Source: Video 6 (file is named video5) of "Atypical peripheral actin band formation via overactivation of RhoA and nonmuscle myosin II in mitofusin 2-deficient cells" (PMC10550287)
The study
The authors use cultured mouse embryonic fibroblasts (MEFs) with or without MFN2, a mitochondrial outer-membrane protein, and test what MFN2 and calcium-dependent signalling do in cell spreading, migration and the actin cytoskeleton.

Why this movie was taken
It tests the calcium/calmodulin-dependent kinase CaMKII by expressing versions of it. Four panels: wt (top left); Mfn2-/- with empty vector, "vec" (top right); Mfn2-/- with wild-type CaMKII (bottom left); Mfn2-/- with dominant-negative CaMKII, "DN" (bottom right). Cells were replated on fibrinogen-coated µ-slides and filmed by transmitted-light (phase-contrast, 20x) time-lapse, without fluorescence. Coloured lines are tracks of individual cells, used to measure velocity. One image every 10 min; the printed clock runs from 00:00 to 18:00 (h:min), while the caption says 17 h 50 min. Scale bar 50 µm.

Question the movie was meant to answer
How do the cells spread and move in each condition, and does expressing either CaMKII version change the behaviour of Mfn2-null cells?

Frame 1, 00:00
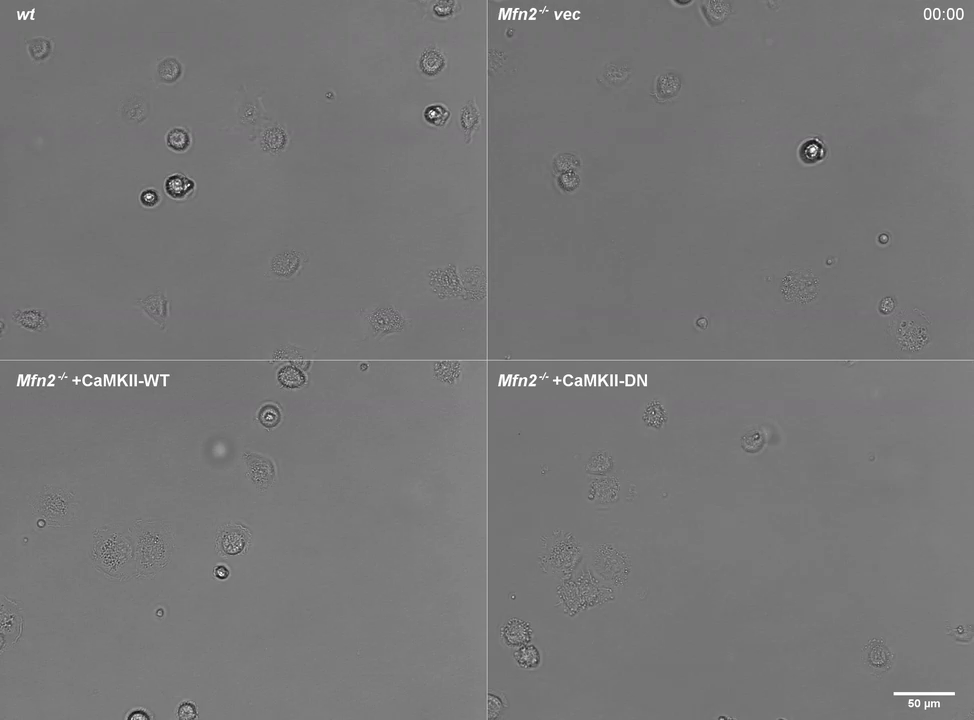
These mouse embryonic fibroblasts have recently been replated and are partway through attaching and spreading, with no clear separation between genotypes yet. In fibroblasts generally, integrins grip a matrix such as fibrinogen, Rac- and Arp2/3-driven actin polymerization pushes out thin lamellipodia, and RhoA-driven myosin contraction pulls on adhesions and retracts the rear. Migration requires these forces to become unequal across the cell, giving it a front and a back.

MFN2 fuses mitochondrial outer membranes and has been implicated in mitochondria-ER contacts that shape calcium handling. Losing it could therefore alter cytosolic calcium and CaMKII, and through them the actin-myosin balance. Adding wild-type kinase to null cells tests the effect of more CaMKII, while the dominant-negative form tests whether endogenous CaMKII activity sustains the null phenotype.

Every panel mixes thick, rounded, refractile cells with flatter, granular ones. Several wt cells are already angular or tapered, suggesting early polarity, whereas a neighbouring CaMKII-WT pair has spread broadly with a thin surrounding lamella, and the DN panel holds a cluster of flattened cells. The smallest bright bodies are probably debris or dying cells. With few cells and no tracks yet, these differences may simply reflect when each cell attached.

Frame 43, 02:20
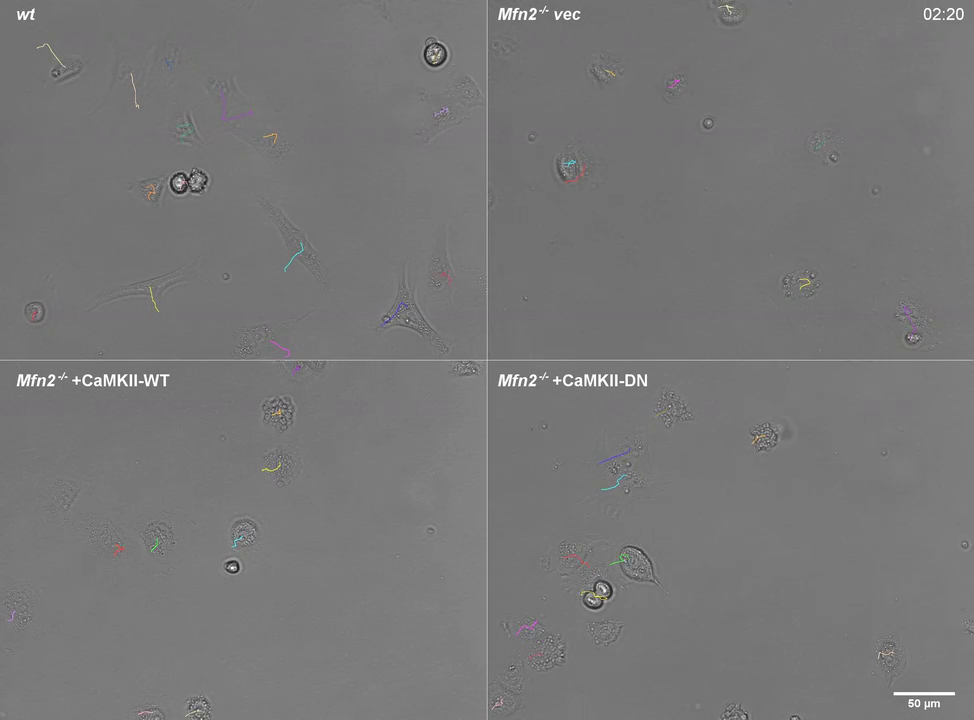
The wt fibroblasts have turned attachment into front-rear polarity, while most Mfn2-null cells remain compact. One round wt cell became triangular by about 01:10 and a long spindle by 02:20; most of its displacement came early, and elongation continued afterwards. Rac-driven protrusion at opposing ends, with contractility held low along the sides, would probably produce this shape.

Null cells with vector can adhere, since a refractile one flattened by 00:40, but they stay rounded and their tracks are short. CaMKII-WT cells also flatten, into discs with scalloped, granular margins, without forming a lasting front. Because round cells in several panels flattened early, late attachment alone explains the difference less well.

Division has already begun. Two CaMKII-DN cells rounded, cleaved by 01:00 and 01:20, and each pair was flat again ten minutes later; another is a doublet at 02:20. Its teardrop-shaped neighbour was flat at 02:10 and is now thick and refractile with a tail, so it is probably rounding for mitosis, not polarizing. A wt cell that had flattened by 01:40 rounded at 02:00 and is also a doublet. Two other DN cells spread and shifted together, too little to show a rescue.

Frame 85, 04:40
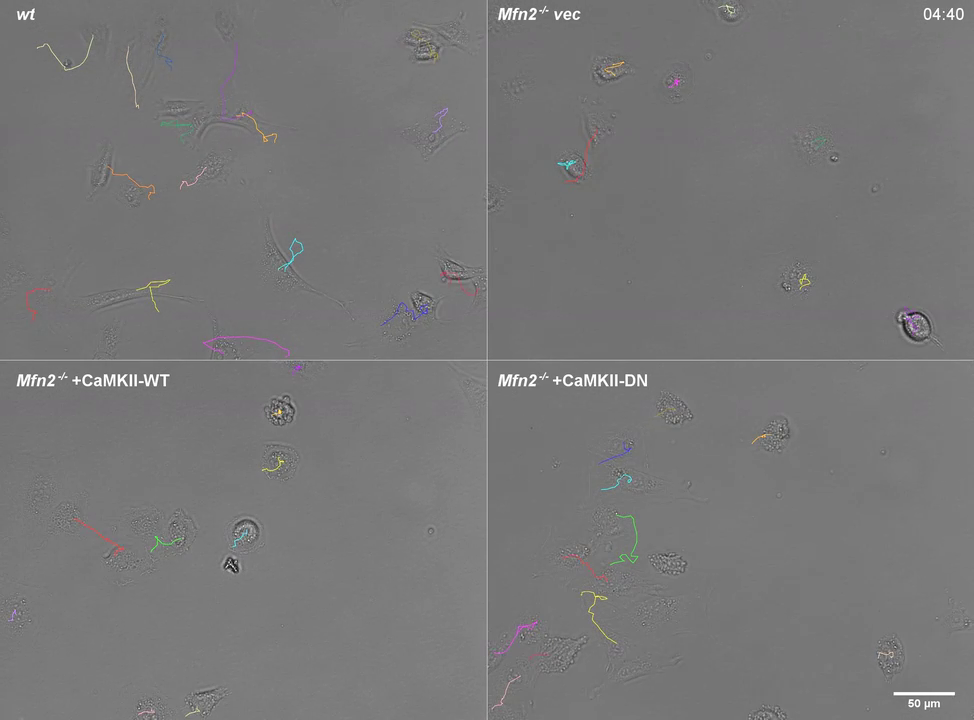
Division now interrupts wt migration, and recovery from it is slower in wt than in null cells. The angular wt cell near the lower edge rounded by 02:40, was a doublet by 03:00, still had one round daughter at about 04:10 and was flat only by 04:40; another wt pair took over an hour, though a third flattened within about 20 minutes. In other adherent cells, adhesions are dismantled before division (PMC6122981) and daughters re-spread through integrins and Rac. Between divisions, one wt cell crawled about 50 µm before turning back by 04:40, while the long spindles shifted little, so elongation alone does not drive travel.

Two CaMKII-WT cells rounded around 03:50, were doublets at 04:00 and were flat, granular pairs by 04:20, so part of their track length is daughter separation. Non-dividing neighbours barely moved, one keeping bleb-like lobes that suggest high cortical tension. Most vector cells also stayed compact, though one moved away from its neighbour and another rounded abruptly at 04:40, trailing a retraction fibre.

The DN teardrop became a doublet by 02:40. Its daughters spread, and one moved roughly 40 µm away, a modest hint of rescue.

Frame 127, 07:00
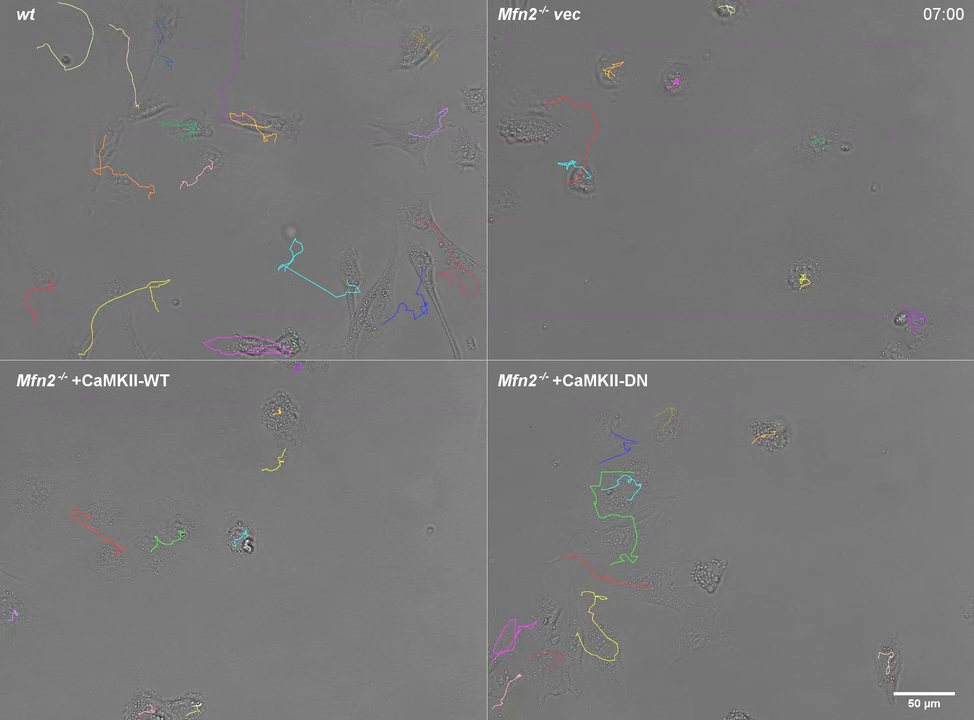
Mitosis is dismantling and rebuilding wt polarity within about an hour, and a null cell does the same in half that time. The central wt spindle pulled its body roughly 45 µm into one end between 05:10 and 05:20, leaving a thin tail; it was cleaving by 05:30, and its daughters were flat by 06:10. That straight track segment is therefore mitotic retraction, not crawling. A second wt cell was round by 05:10, cleaved by 05:30 and had elongating daughters at 06:10, and a third rounded at 06:30 and cleaved by 06:50. The vector cell round at 04:40 furrowed at 04:50 and was a flat pair by 05:00, so adhesion and cortical remodelling are quick without MFN2.

Another wt spindle did travel, about 70 µm by 06:30. Its front and rear were probably coordinated by protrusion and rear detachment.

The blebbed CaMKII-WT cell gradually flattened in place, perhaps as cortical tension eased or adhesion strengthened. Spreading is thus possible here without a front forming. Most vector cells stay put, though one travelled about 50 µm. Several DN cells are thin and relocate, strengthening the hint of partial rescue, although their paths double back.

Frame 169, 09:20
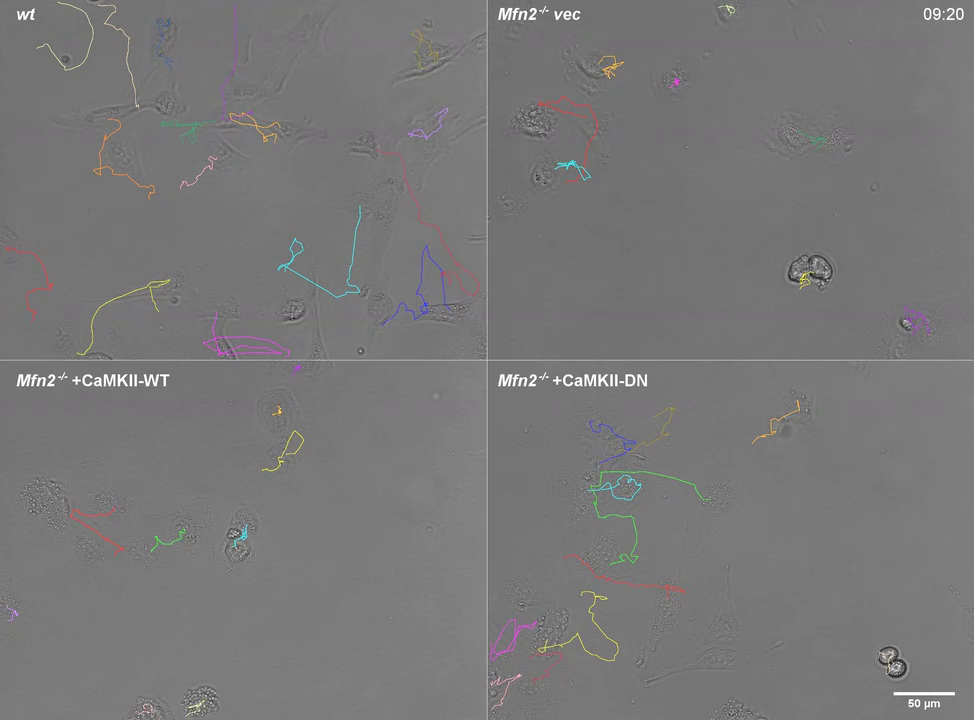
The null cells can round, divide and re-spread rapidly, which places their deficit in sustaining a migratory front rather than in adhesion or cortical remodelling as such. One vector cell was still flat at 08:10, round at 08:30, cleaved at 08:40 and an extended daughter pair by 08:50; a second rounded at 09:00 and is cleaving at 09:20. A CaMKII-WT cell thickened from 07:40, was a doublet at 08:10 and had flattened ten minutes later; another went from dumbbell at 09:00 to flat, granular daughters by 09:20. The blebbed CaMKII-WT cell kept thinning in place, so CaMKII-WT still permits spreading with little travel.

Two wt cells instead crawled persistently, each about 65-70 µm, mostly after 07:40 and without rounding. Sustained Rac-driven protrusion coupled to rear release probably powers this. Another wt cell drew back along its long tail from about 08:30, then re-spread crosswise by 09:10: polarity is stable but reversible.

CaMKII-DN cells move closer to wt behaviour: one relocated about 55-65 µm, and thin cells with long processes occupy the area where a compact granular cell sat. A DN cell also rounded at 09:10 and is a doublet now. This strengthens the partial rescue, although the cells are few.

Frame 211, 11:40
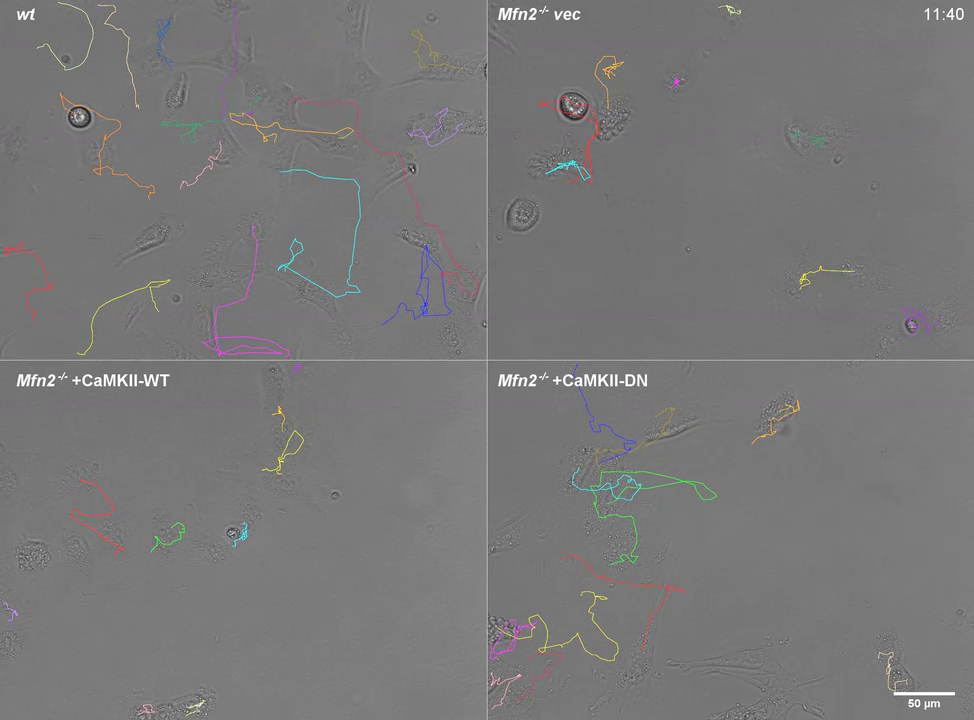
The wt fibroblasts now sustain and steer their fronts. Three crawled roughly 80-100 µm each without rounding, two of them turning sharply, so protrusion can be re-aimed without losing rear release; local Rac activation probably selects the new front. Mitosis still interrupts this: one wt cell was round by 10:20, a doublet at 10:40 and nearly flat by 11:10, and another, round since 11:20, has not yet cleaved.

Null cells with vector keep their rapid division cycle. The doublet seen at 09:20 was flat by 09:30, and a daughter then moved about 40 µm before pausing from about 11:00, so a null cell can form a front but does not hold it steadily. Two other vector cells are now round, probably entering mitosis.

CaMKII-WT cells remain granular and largely local, although one disc narrowed into a strip with little displacement. CaMKII-DN daughters were flat by 09:40 and drawn out by 10:20, and another DN cell travelled about 60 µm, which supports partial rescue. A third reversed and its body moved back roughly 75-80 µm between 10:20 and 11:40, contracting into a compact granular mass at 11:00 before thinning again. The cell itself moved, without cleaving, so this is probably crawling aided by contraction of the trailing part, and it adds path without net travel.

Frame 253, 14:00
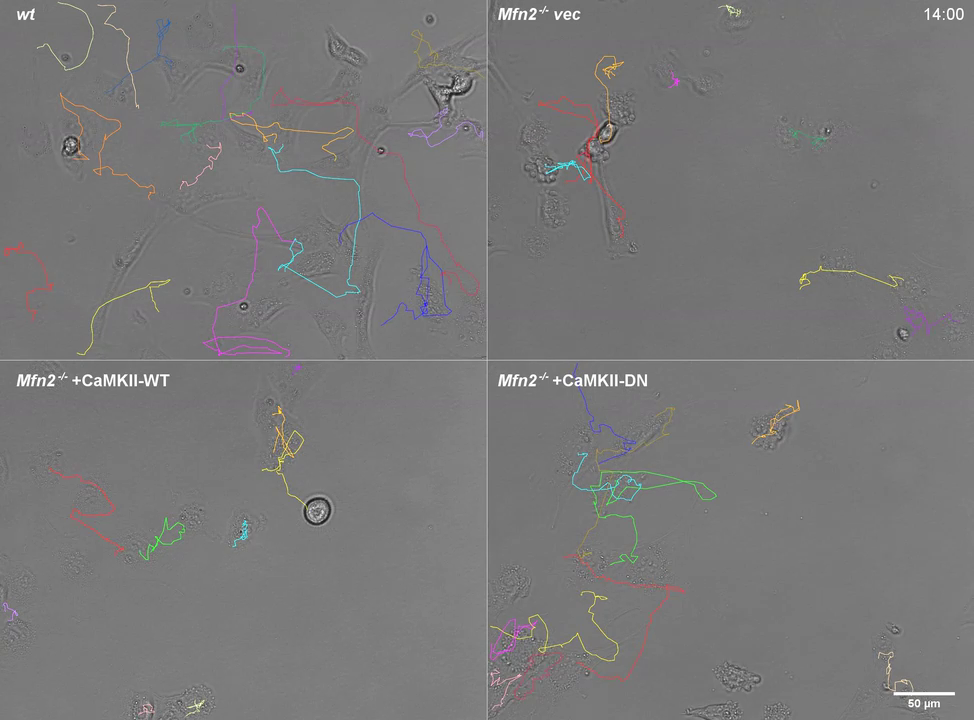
Post-mitotic recovery varies within wt but is short in the null cells. Two vector cells were doublets by 11:50 and 12:00 and flat by 12:10, a third divided around 13:10 and was flat by 13:30, and a fourth rounded at 13:40 and is cleaving at 14:00. A CaMKII-WT cell rounded at 13:30, cleaved at 13:40 and has flat daughters now. One wt pair instead has stayed compact since 12:00, perhaps through weak adhesion or injury, whereas another wt cell rounded at 12:20 and its progeny were flat by 13:30.

A vector cell formed a spindle and moved about 50 µm, and another advanced roughly 35 µm after its pause, so null fronts can re-form.

CaMKII-WT neighbours stay mostly local. One crawled about 35 µm as a thin, flat disc before rounding abruptly at 14:00, probably for mitosis, so this displacement is migration and not mitotic detachment.

One CaMKII-DN cell travelled another 50-60 µm, but a long DN spindle shortened into a compact, lobed body by 14:00, probably as contraction overcame its adhesions. Rescue thus still looks partial.

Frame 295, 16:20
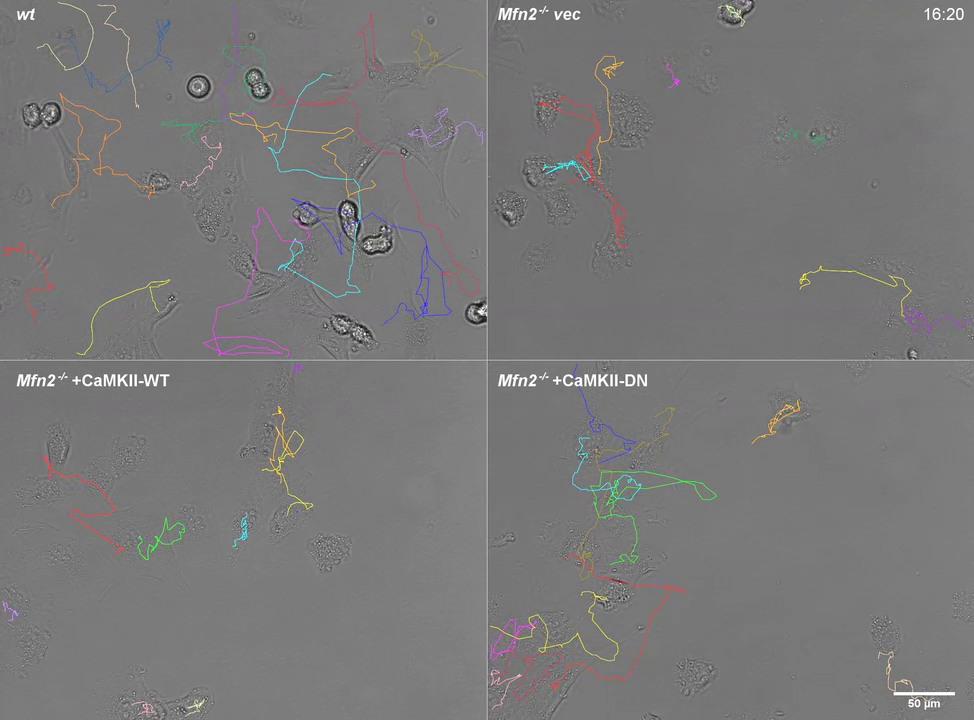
Mitosis dominates this interval in all four conditions, and the null cells re-spread at least as fast as wt. Two neighbouring wt cells had become doublets by 15:20 and were mostly flat by 15:50, and two others that were round at 15:50 are doublets at 16:20. The compact wt pair I suspected of injury flattened by 14:40, so its recovery was merely slow.

The round CaMKII-WT cell cleaved by 14:20 and was flat ten minutes later, confirming pre-mitotic rounding. Another repeated this between 14:40 and 15:00, and two more were doublets at 15:50 and are already flat, granular discs, so extra CaMKII permits cytokinesis and integrin-based re-spreading without producing lasting fronts. One CaMKII-DN pair was slower, with a daughter still round at 16:00, 40 minutes after cleavage.

Migration still favours wt: two tracks lengthened by roughly 75-80 µm. One of these cells, however, slid its body into one end of a long spindle, rounded by 15:40 and cleaved by 16:00, so mitotic retraction inflates its path. Vector cells managed about 30-40 µm. CaMKII-DN cells divided but travelled little, the longest new path being about 30 µm. The partial rescue therefore looks intermittent, probably because division resets polarity, or weaker than I suggested.

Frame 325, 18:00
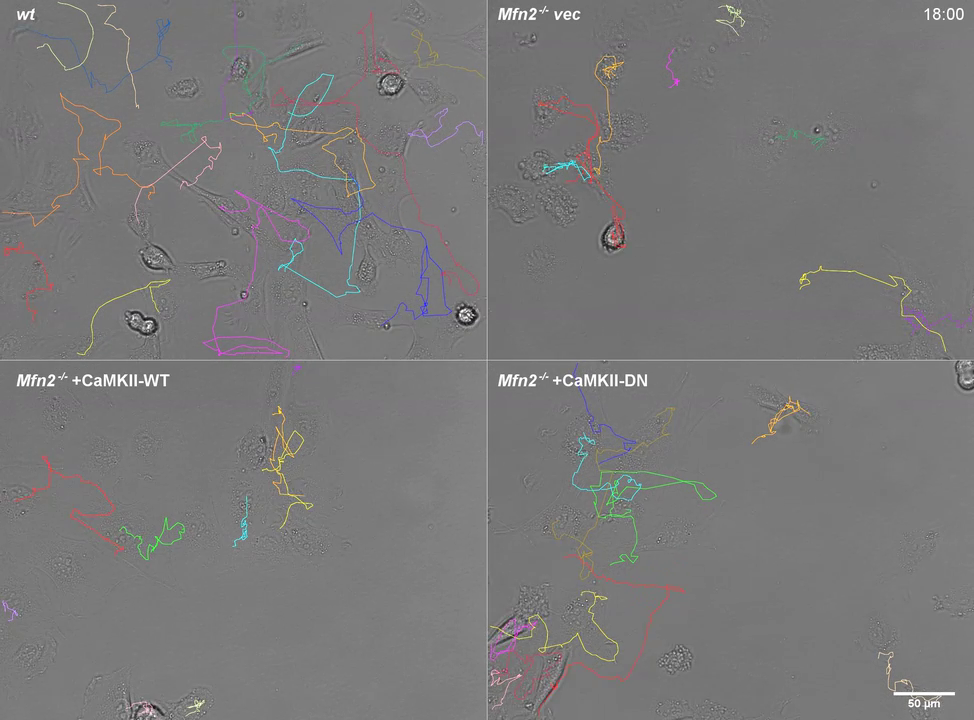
The movie ends with wt fibroblasts still combining division with extended movement, and with Mfn2-null cells showing competent division but weaker directional travel. One wt cell was a doublet by 16:30 and flat by 17:10. A strongly blebbing pair, cleaved at 16:50, recovered more slowly, one member staying round until 17:40, perhaps because cortical tension delayed its re-spreading. One wt track lengthened by about 55 µm. Two long straight wt segments are not migration: at 16:30 one track leapt about 55 µm onto another cell while the cell it had followed rounded and cleaved in place, and at 16:50 another leapt 65 µm to a cell already sitting there.

A vector cell advanced about 45 µm while another rounded by 18:00. One CaMKII-WT track also gained about 40 µm, so my description of these cells as staying local was too absolute.

Three CaMKII-DN cells divided: one rounded by 16:40, cleaved by 17:00 and was flat by 17:20; a long-compact lobed one rounded by 17:10, cleaved at 17:30 and was a thin, drawn-out pair by 17:40; a third cleaved at 17:50 and is already elongated. DN tracks barely lengthened. Blocking CaMKII therefore appears to favour wt-like shape and intermittent movement, probably by easing a cytoskeletal restraint, without clearly restoring sustained migration here. Few cells and frequent divisions keep this tentative.

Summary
Fibroblasts spread when integrins hold the matrix while actin polymerization pushes the edge outward. They travel only if protrusion, adhesion and myosin contraction stay unequal from front to back. At 00:00 all four populations were attaching. By 02:20 one round wt cell had become a spindle, and by 04:40 several were elongated, whereas vector cells mostly stayed compact. Wt cells later crawled persistently, about 65-100 µm between 07:40 and 11:40, and turned without losing their front. Vector cells moved less, though one formed a spindle and moved about 50 µm by 14:00. CaMKII-WT cells flattened into granular discs and stayed mostly local. CaMKII-DN cells became thinner and relocated more from about 04:40 to 11:40, then slowed. Division repeatedly dismantled and rebuilt adhesion in every condition. Wt daughters often took 20-70 minutes after cleavage to flatten, and one pair over two hours; null daughters, with or without CaMKII constructs, usually took 10-20. The null deficit therefore lay in keeping a migratory front, not in re-spreading.

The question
The movie answers partly. Mfn2-null vector cells spread less asymmetrically and travelled less than wt (04:40, 09:20, 18:00). Track length per tracked cell was very roughly 11 µm/h in wt, 7-8 with CaMKII-DN, 5 with vector and 4 with CaMKII-WT, including divisions and track jumps. CaMKII-WT thus gave no evident rescue, despite moves of about 35-40 µm late on. CaMKII-DN shifted some cells towards wt-like thinness and movement (09:20, 14:00), but others stayed compact and tracks barely lengthened by 18:00. That suggests endogenous CaMKII activity helps restrain null cells, and shows partial rescue here. Another movie of the study points the same way: null cells given AIP, a CaMKII-inhibiting peptide, elongated and left longer tracks than null cells in DMSO. Few cells per panel, division-related displacement and at least two track jumps in wt limit the comparison. CaMKII activity, calcium and expression levels are not visible, so the mechanism remains inferred.

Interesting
1. Pre-mitotic retraction moves cells. A wt spindle drew its body about 45 µm into one end by 05:20, then cleaved by 05:30. Residual adhesions may choose where division occurs; in other cells retraction fibres carry a memory of interphase shape (PMC7614879). Velocity may be overstated. I am confident of the movement, less of its cause. Imaging paxillin and a cell-cycle reporter, and recalculating velocity without mitoses, would test this.

2. Null cells re-spread after division faster than wt: one vector cell went from furrow to flat pair between 04:50 and 05:00, another from cleaved to extended daughters between 08:40 and 08:50. Retained adhesions could bypass a step that is slow after replating, or wt daughters may stay contractile for longer. The speed is clear; the explanation is a guess. Comparing replated and post-mitotic cells with traction and Rac sensors would test it.

3. Many null cells remain granular, while many wt cells look smoother as they thin. This could reflect clustered mitochondria or vesicles, or simply greater thickness, since phase contrast depends on both. My confidence is low. Organelle labels with cell-height measurements, followed by MFN2 re-expression, would separate these.

